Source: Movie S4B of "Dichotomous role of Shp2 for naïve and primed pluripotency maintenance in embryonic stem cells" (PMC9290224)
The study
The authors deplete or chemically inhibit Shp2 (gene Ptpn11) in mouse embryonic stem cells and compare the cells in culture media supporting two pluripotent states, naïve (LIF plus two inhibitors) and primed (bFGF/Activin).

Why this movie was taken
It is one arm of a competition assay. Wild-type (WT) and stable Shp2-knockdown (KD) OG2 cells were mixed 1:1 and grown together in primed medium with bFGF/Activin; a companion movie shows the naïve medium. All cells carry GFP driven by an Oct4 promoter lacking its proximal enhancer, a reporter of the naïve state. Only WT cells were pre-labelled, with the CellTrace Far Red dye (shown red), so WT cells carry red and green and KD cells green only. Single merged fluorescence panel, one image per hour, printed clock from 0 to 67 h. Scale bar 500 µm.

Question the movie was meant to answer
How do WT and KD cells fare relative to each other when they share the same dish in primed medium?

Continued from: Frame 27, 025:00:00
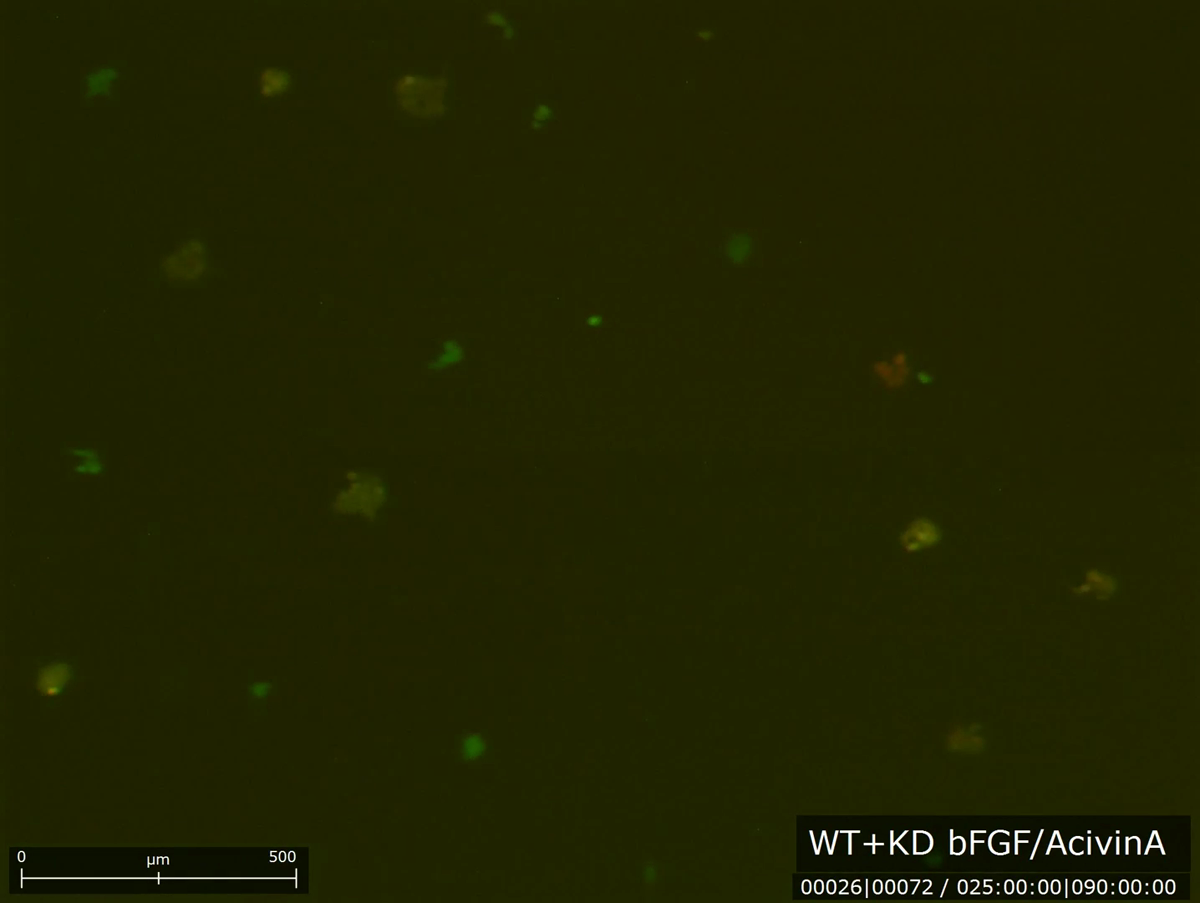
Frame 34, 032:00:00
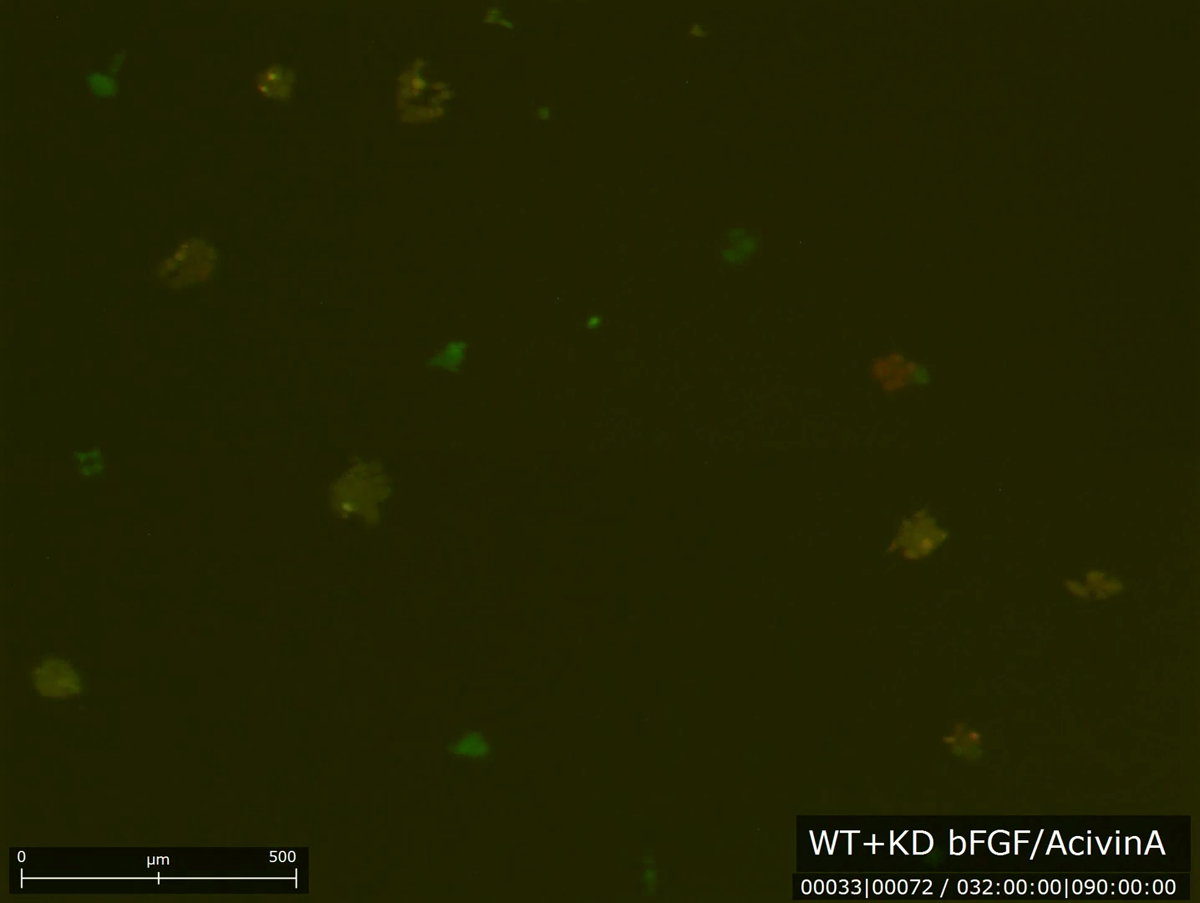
WT cells widen their lead as their colonies spread and a KD group is lost. The WT colony left of centre grows to roughly 100–115 µm, and the spotted one on the right flattens into a broader, lobed sheet, so proliferation with spreading remains likely. The bright spot in the lower-left colony is gone by 27 h without visible damage. The colony near the top instead opens gaps from about 29 h, probably as cells loosen contacts or some die.

A GFP-only, presumably KD, group at lower left condenses into two bright bodies by 28 h, then vanishes between 30 and 31 h. Division followed by detachment is possible, but apoptotic fragmentation fits too. Another near the top shrinks to a speck, but it carries some dye-like signal, so its genotype is uncertain. The far-left KD group persists as about four small bodies. The mainly GFP-bright body beside the dye-rich WT group joins it and flattens, so it was probably a living cell rather than a fragment.

Several WT colonies shift toward CellTrace over GFP, mainly because their CellTrace signal climbs while total GFP also rises, more slowly. This does not yet show falling reporter activity in most colonies. Other surviving KD groups also widen and stay GFP-bright.

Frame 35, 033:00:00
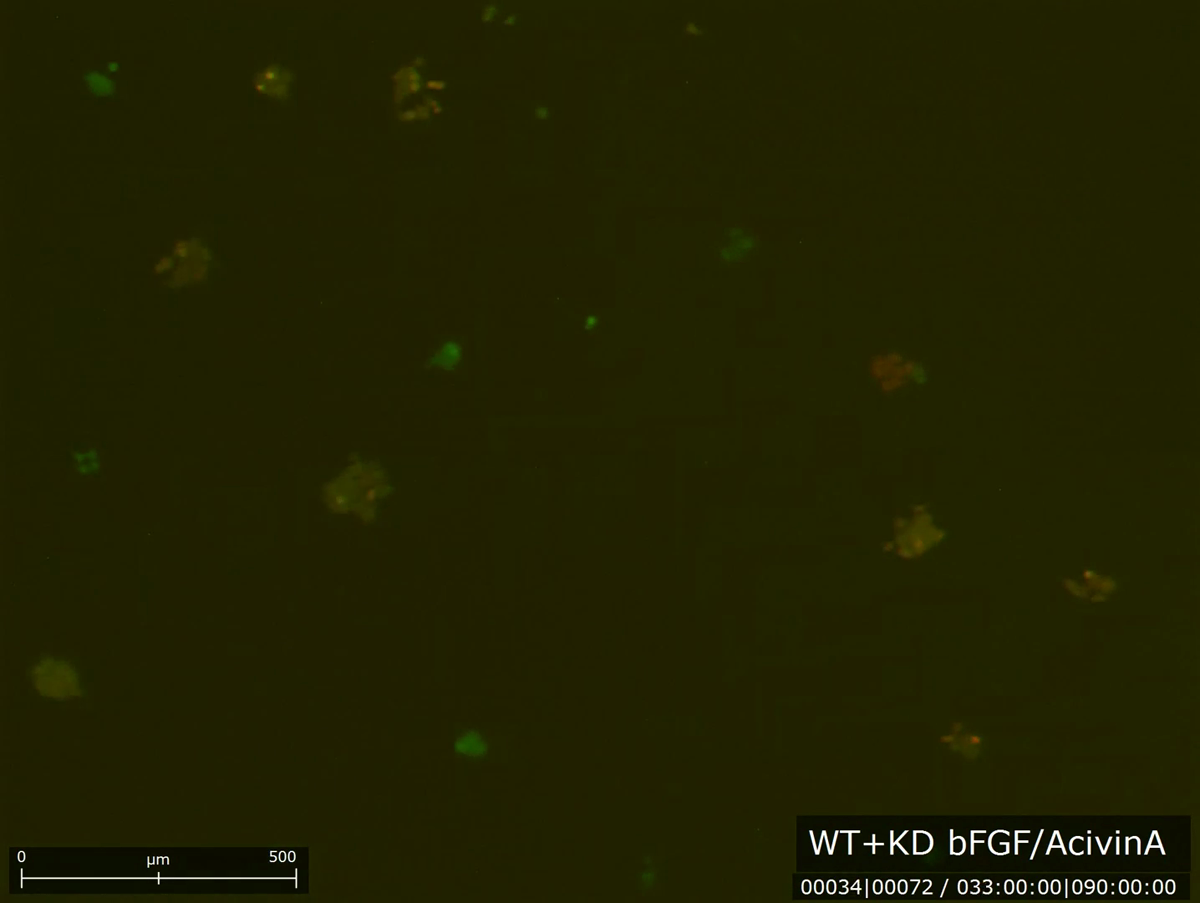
WT colonies loosen their cell–cell contacts this hour more than they grow. The ragged one near the top breaks into an upper cluster, a lower row and small bodies between them, while the upper-left WT colony pushes out a nearly separate dye-rich cell at its edge. Weakened E-cadherin cohesion and greater motility would fit cells leaving the compact naïve state, but rounded, dye-concentrated pieces could also be dying cells. The largest WT colony, left of centre, stays cohesive at about 120 µm, and its bright spot weakens as a dye-rich one appears inside, perhaps cells rounding and respreading.

GFP-only, presumably KD, cells mostly contract: the two brightest pull in their pointed edges, and the upper-left cell's extension is replaced by a separate small body, either a fragment or a daughter. The far-left group keeps its four-lobed form, so it may be four attached cells rather than debris. No KD group is lost, so WT's lead holds without clearly widening.

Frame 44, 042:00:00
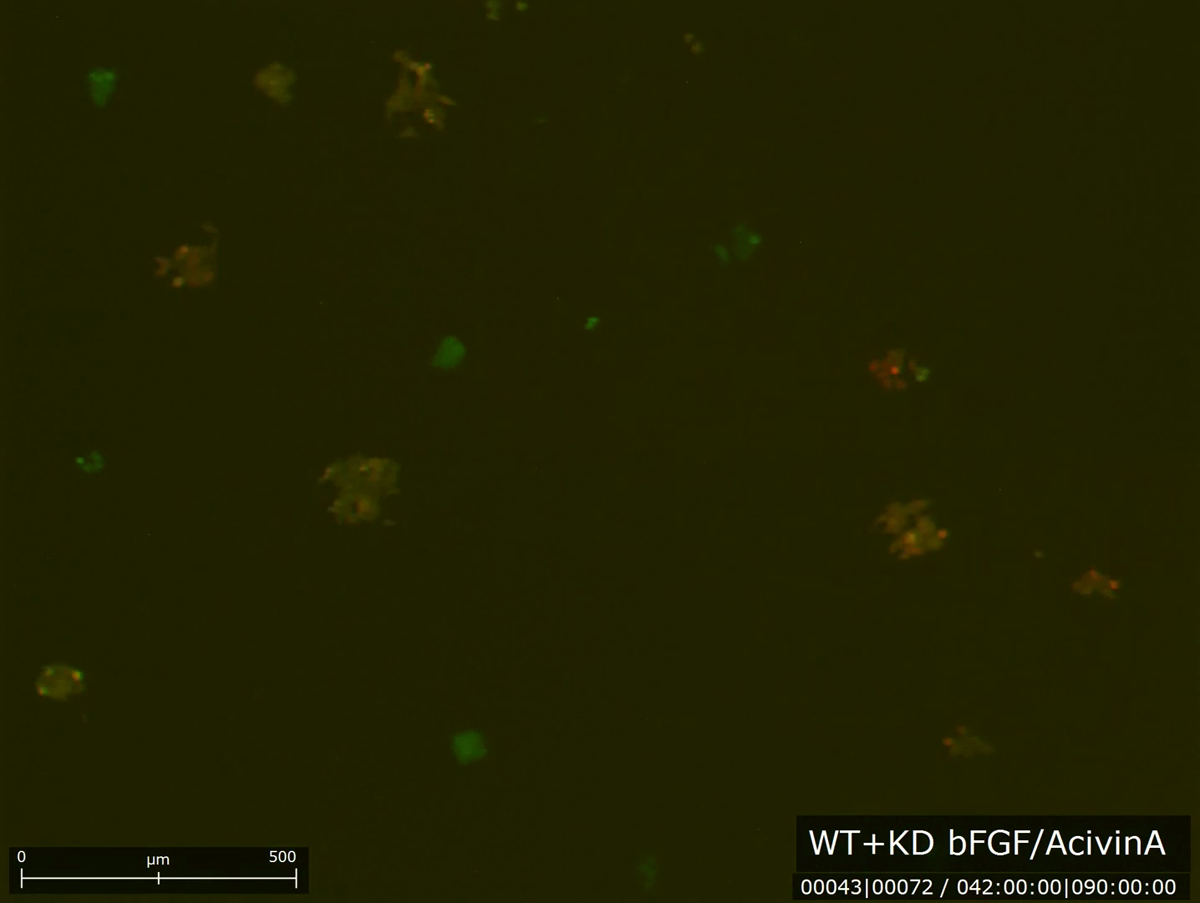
WT cells keep their lead, but their colonies now scatter and regroup as well as grow. The ragged colony near the top rejoins into one sheet by 35 h, then opens gaps and becomes star-shaped. Its loose pieces at 33 h were therefore probably mostly living, motile cells rather than dying ones. The largest WT colony widens to roughly 120–145 µm, and the spotted one on the right splits along a cleft by 41 h. A small body sits some 60 µm from the rightmost WT group after a faint extension on that side, so perhaps a cell migrated out.

Several WT groups shift further toward CellTrace. In the rightmost group total GFP falls clearly, consistent with exit from naïve pluripotency. In the larger colonies total GFP still rises while GFP per area slips, and the CellTrace signal rises faster, so dispersal and thinning could account for much of their shift.

GFP-only, presumably KD, groups diverge: the far-left one shrinks, yet two compact groups stay GFP-bright and enlarge slightly. The speck near the top, of uncertain genotype, almost disappears by 41 h. The GFP-bright cell beside the dye-rich WT group pulls partly apart from it, so its joining was reversible.

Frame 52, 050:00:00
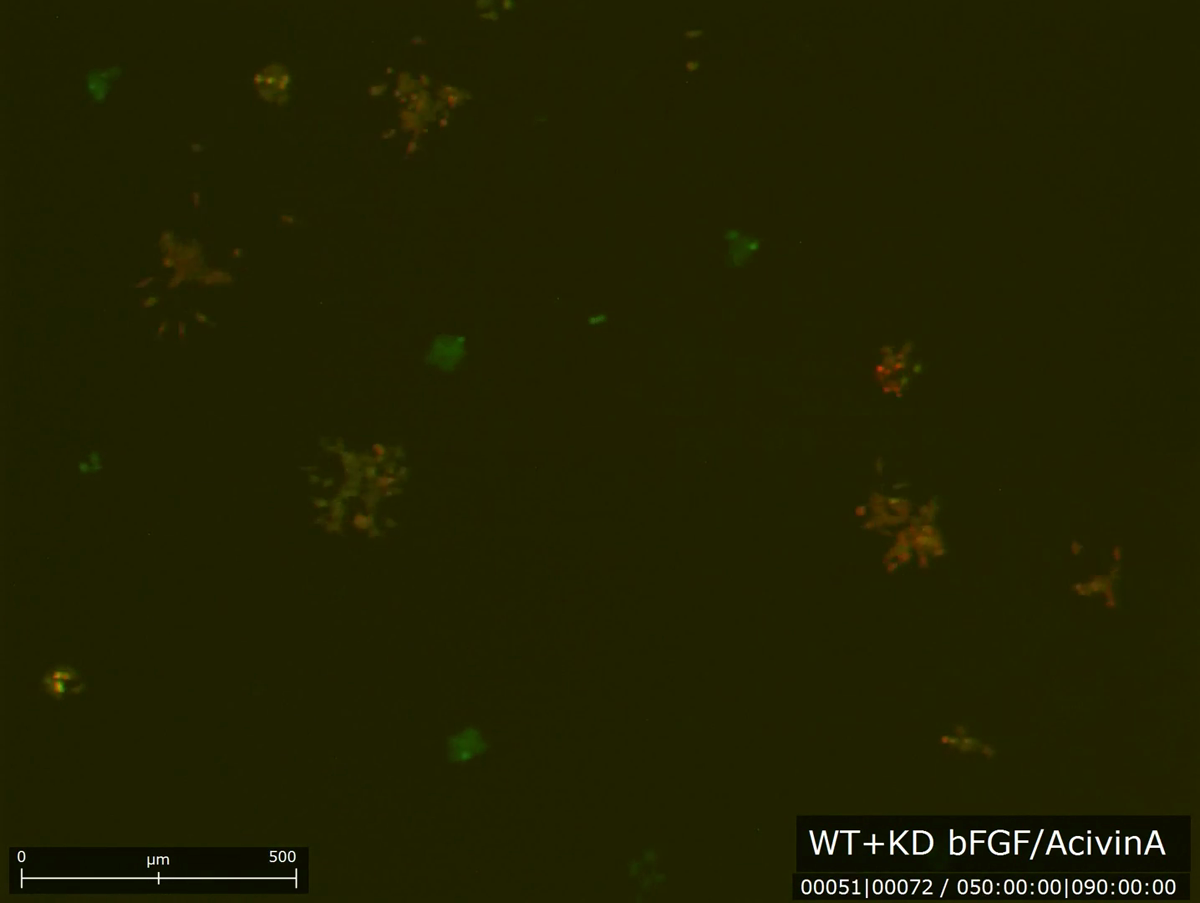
WT colonies now shift from growing as sheets to dispersing. The upper-left colony becomes star-shaped by about 46 h, and by 50 h it is ringed by slender, outward-pointing cells, a few of them 100–200 µm away. The largest colony stays cohesive until about 46 h, then opens into many pieces spanning roughly 175 µm. The rightmost group extends two arms, then separate bodies appear beyond it. Elongation and outward movement favour active migration over death. Loosened E-cadherin contacts are a likely means: in another ERK- and Activin-dependent exit from the naïve state, E-cadherin leaves the membrane (PMC9323356). The lower-left WT colony instead contracts, so dispersal is not universal.

Most GFP-only, presumably KD, groups neither scatter nor grow much: two stay compact and GFP-bright, and another draws together, which fits delayed naïve exit. The KD group at the bottom edge does loosen into about four pieces, but they stay within roughly 65 µm. The largest WT colony mixes GFP-rich and dye-rich pieces, from uneven labelling or included KD cells.

The small body near the rightmost group stays fixed from 42 h, then vanishes, so it was probably debris or a dying cell rather than a migrant.

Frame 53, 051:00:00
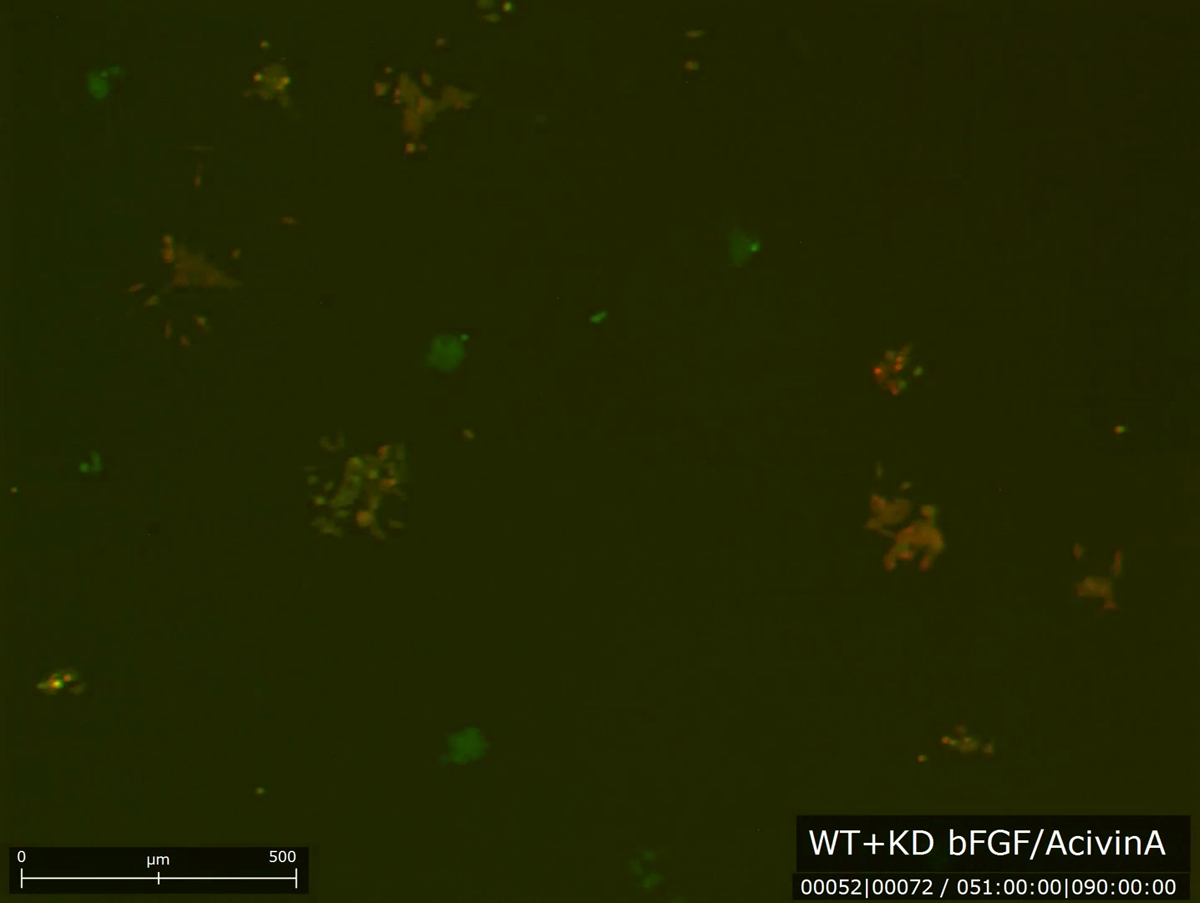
WT cells shed or redistribute single cells this hour while their colonies draw together. About five small, round bodies with both GFP and CellTrace appear at once in open ground, some more than 200 µm from any WT colony. ES cells could hardly crawl that far in an hour, so these are probably detached WT cells, living or dying, that drifted through the medium and settled. Their simultaneous arrival suggests a shared disturbance, perhaps a medium change. Whether they spread or vanish will show if they are viable.

The WT colony near the top fuses many pieces into a smoother, armed sheet, and the large right-hand one also smooths, so the scatter at 50 h is partly reversible, as loose, remodelling contacts would allow. The compact WT colony near the upper left instead becomes ragged.

GFP-only, presumably KD, groups barely change and none is lost. The background rises slightly in the GFP channel, so GFP levels should not be compared across this hour.

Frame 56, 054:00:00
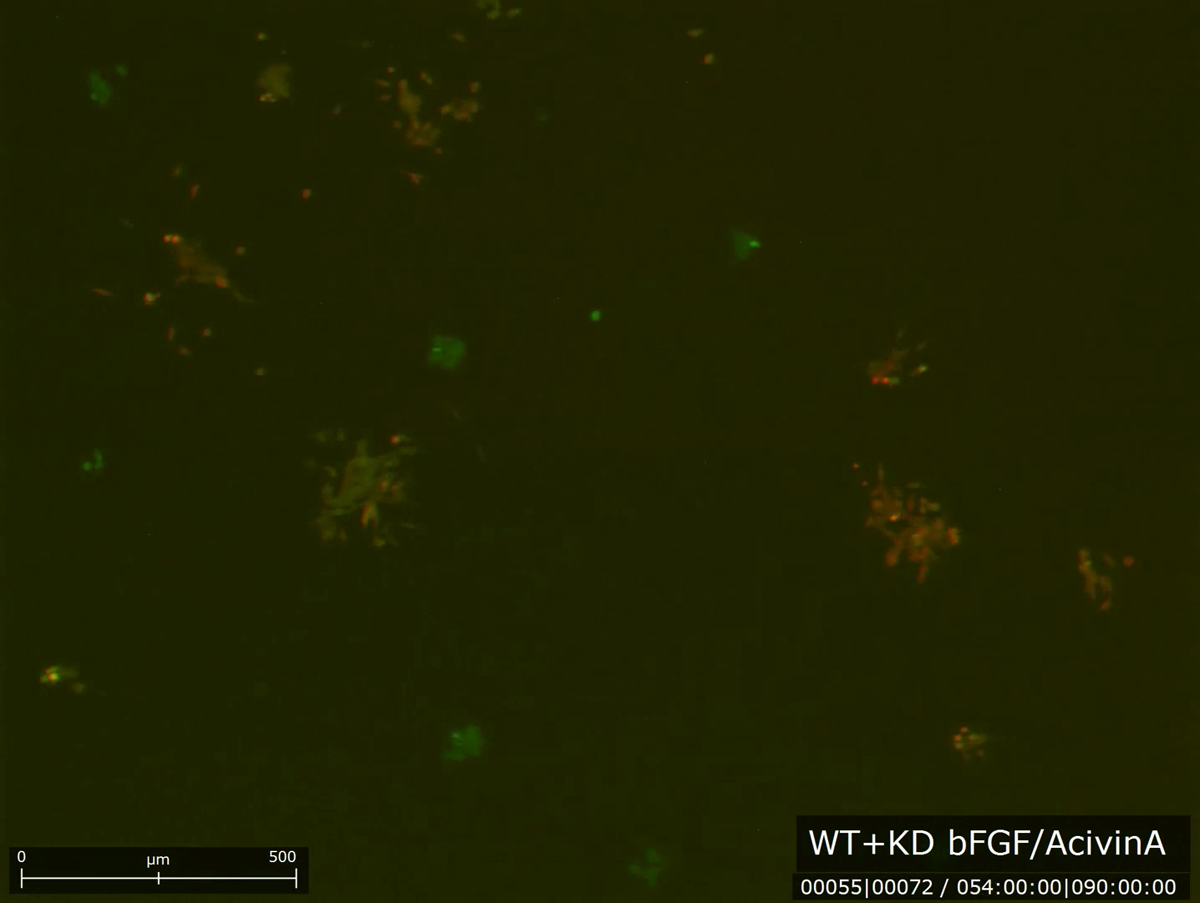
WT colonies resume dispersing, so their drawing together at 51 h was only a pause. The large right-hand colony frays from smooth lobes into many slender cells, and the armed one near the top splits into two main clusters with satellites. The largest colony does the reverse, its pieces merging into a more continuous sheet with a fringed, radial edge. Around the upper-left colony, elongated WT cells shift outward over successive hours, which supports active crawling, probably through cycles of protrusion and adhesion turnover. Two round, dye-rich bodies at this colony's tip could be new daughters.

Most of the small bodies that appeared in open ground at 51 h are gone by 54 h, most without spreading, so they were probably dying or poorly attached WT cells. WT cells therefore pay some cost too.

Most GFP-only, presumably KD, colonies stay compact, GFP-bright and nearly unchanged in size. The loosened one at the bottom edge instead pulls its pieces back together and broadens, from under 50 to about 55 µm, so KD cells can still spread and re-adhere. A small, elongated KD body rounds up, which could precede division or detachment.

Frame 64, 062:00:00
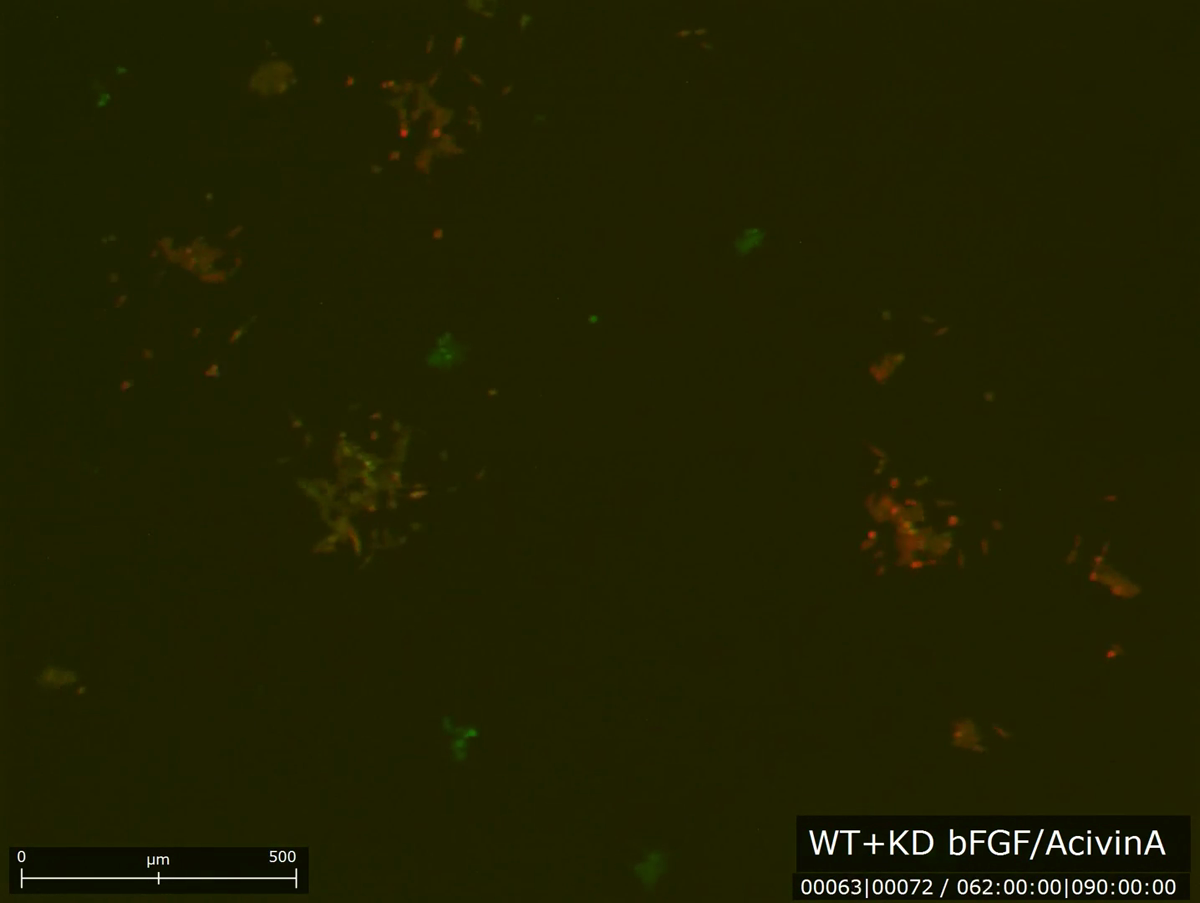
WT cells keep dispersing while the remaining KD foothold erodes. One dye-rich WT cell leaves the rightmost colony, covers about 75 µm by 57 h and then slows. A second small body lies beside it by 61–62 h; division is possible, but a faint elongated cell between colony and migrant at 60 h could instead have followed it. The large right-hand colony sheds elongated cells and gains many rounded, dye-bright ones, a mix that could be migration, mitosis or some death. Two smaller WT colonies instead smooth into flat sheets. The GFP-bright cell beside the dye-rich WT group moves off by about 80 µm, then loses half its area around 58 h; it now carries dye-like signal too, so its genotype is uncertain.

Among GFP-only, presumably KD, groups, the far-left cluster disappears between 57 and 58 h. The upper-left one dwindles to small bodies, and the lower compact one breaks into bright, condensed lobes late in the interval. That looks more like apoptotic collapse than migration, so even established KD colonies appear vulnerable. Three others persist, two of them shrinking.

The KD body that rounded up by 54 h has neither divided nor detached, only dimmed. GFP weakens in KD colonies as much as in several WT ones while its background falls, so this is not evidence of WT silencing.

